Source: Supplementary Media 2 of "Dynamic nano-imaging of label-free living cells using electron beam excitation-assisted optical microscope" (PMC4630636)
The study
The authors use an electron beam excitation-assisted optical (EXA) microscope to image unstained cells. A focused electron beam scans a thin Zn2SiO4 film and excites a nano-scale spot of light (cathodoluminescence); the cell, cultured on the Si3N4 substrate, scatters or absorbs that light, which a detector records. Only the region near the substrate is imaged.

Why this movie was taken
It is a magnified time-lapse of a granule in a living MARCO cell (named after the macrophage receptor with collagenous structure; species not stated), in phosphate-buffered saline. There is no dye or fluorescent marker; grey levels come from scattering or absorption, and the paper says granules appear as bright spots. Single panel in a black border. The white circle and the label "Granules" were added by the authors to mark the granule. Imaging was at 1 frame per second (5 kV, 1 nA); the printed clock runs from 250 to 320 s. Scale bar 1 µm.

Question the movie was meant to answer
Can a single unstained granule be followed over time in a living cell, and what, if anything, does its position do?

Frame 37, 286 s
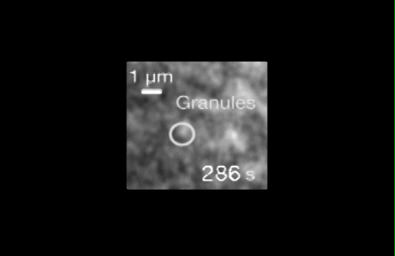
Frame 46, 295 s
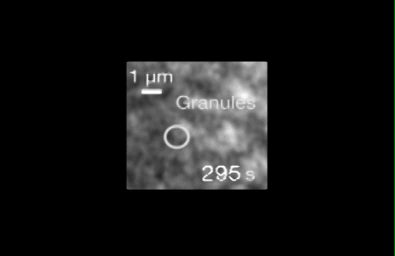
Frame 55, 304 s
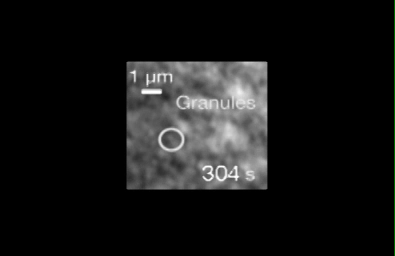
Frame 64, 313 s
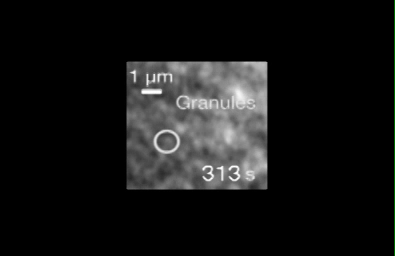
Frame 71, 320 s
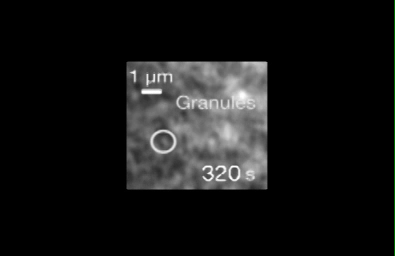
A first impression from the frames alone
One scatterer appears to become a bright part that stays and a faint part that moves on. In the frames, a strong diffuse scatterer stalls near the granule's 286 s position while a faint spot continues along the old heading. By 304 s they are roughly 0.85 µm apart. Inference: a vesicle may bud from a larger organelle, two overlapping organelles may part, or the granule may leave a patch of denser cytoplasm. If it is fission, an unlabelled splitting event near the substrate has been caught. A serious caveat is that the faint spot stays near the centre of a smoothly moving overlay ring in a compressed video. Motion-compensated compression or the viewer's expectation could favour such a spot.

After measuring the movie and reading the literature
A granule slows while a faint spot moves on
In one unstained cell a bright granule slows while a faint spot beside it really does move on along the old heading with the authors' drawn ring, but whether the spot came out of the granule, parted from it or was only nearby cannot be told from this recording.

First, what failed: the tests that would decide fission cannot be run here. There is no membrane label, no raw data and no independent repeat, and fitted brightness is too background-dependent to test mass conservation. Everything below concerns one granule and one spot in one cell.

The movie is a crop of the paper's Media 1, which has no ring on this granule (template match 0.997; matched frames 0.90-0.98). That tests overlay and compression artefact, though not biology.

Seen: the bright body is the granule itself. It moves 19 nm/s until 285 s, slows to 8 nm/s until 315 s, then moves on at about 31 nm/s. It does not stay behind. The authors' ring runs in straight segments and leaves it: 0.35 µm off at 285 s, 0.91 at 305 s, 1.05 at 320 s. Keyframed placement is inference.

Seen: the faint spot exists without the ring in 13 of 13 frames tested and in the mean of seven frames Media 1 does not contain. It moves about 28 nm/s, 0.7-1.0 µm from the granule.

Is it special? Its contrast is not: 9th of 15 peaks on control paths, matched by 144 of 232 control tracks. Its steady motion is: only 7 of 232 match contrast, displacement and straightness, 3 of 232 after a back-tracking check, and 1 and 0 of 23 in the same window. My earlier count of 17% was inflated by border-running tracks and is withdrawn. Two cautions: the ring selected this path, and the cleaned controls lose some long movers.

For parting: a shoulder on the granule at 288-298 s, nearby texture moving less, a valley opening from 300 s, and a spot speed near the granule's earlier 32 nm/s. Against: the spot is dimmest near 300 s and brightens later, and no neck is resolved. Whether such partings are common elsewhere is undecided (1 of 9 pairs forward, 1 of 11 reversed).

Untested: cause and origin. I give independent structure or texture about 50%, parting of two organelles 25%, budding 20%.

The paper reports leftward motion at 33 nm/s and no split, yet Fig. 3b shows the nearly empty ring at 300 s with a brighter spot outside. I measure 15 nm/s for the granule and 28.5 for the ring. Label-free parting of cargos is already published (PMC10645962), as is budding from granules (PMC5066221). The firm result is modest: after about 285 s the marked path is not the bright granule's.

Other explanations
1. Two overlapping or touching organelles part: about 25%. For: lower-left shoulder at 288-298 s, valley in the profile from 300 s (granule 170, valley 106, spot 111; at 313 s 160, 79, 115), unusual straight motion. Against: spot dimmest just after parting; two bodies not resolved before 286 s.
2. Fission or budding from the granule: about 20%. For: the same evidence; fitted integral falls from about 14,900 (287 s) to 8,500 (300 s) and 6,300 (313 s). Against: the 287 s fit is stretched by background, and the integral was already 8,600 at 253 s, so mass conservation is untested; no neck; no membrane label.
3. Ring or compression makes the spot: under 3%; spot present in ring-free Media 1 and in unshared frames.
4. Granule leaves a fixed dense patch: under 3%; the bright part is the granule and moves on after 315 s.
Scattering side lobe or a structure entering the shallow imaging depth counts under (b) of the best explanation and cannot be separated.

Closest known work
PMC10645962 (opened), nearest: label-free iSCAT in COS-7 cells, one dimeric cargo split into two cargos and one cargo left a trimer; stalls and restarts. Same: unlabelled bodies slow and part. Different: 50 Hz, cargos resolved as separate before parting. Left as new here: at most one unresolved example by EXA imaging in a MARCO cell.
PMC5066221 (opened): small vesicles budding from granules in activated mast cells (dextran label), granule fission by soft X-ray tomography. Labelled, other cell.
PMC6922317 (opened): label-free holotomography; mitochondrial fission and fusion shown in a movie. Other organelle.
PMC13194982 (opened): searched words gave no match.
PMC10081331, PMC8203412, PMC8325962, PMC5412567: openings only.
PMC4630636: the source.

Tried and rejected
My first conclusion, that the spot is no more unusual than other speckles, failed when controls were cleaned: its motion is in the top 1-3%. The first receding-pair test (18/213 forward, 22/213 reversed) included points on the authors' overlay circle and double counts; cleaned, it has 9 and 11 pairs and decides nothing. The cleaned controls drop tracks that leave the region, which removes some long movers and makes the spot look somewhat rarer. The spot's back-track error of 0 is by construction, since its start was found by back-tracking. Overlay or codec origin rejected. Fixed remnant rejected. Photometry for mass conservation unusable. Origin of the spot before 297 s: tracker locks on to the granule. First view_frames crop missed the panel.

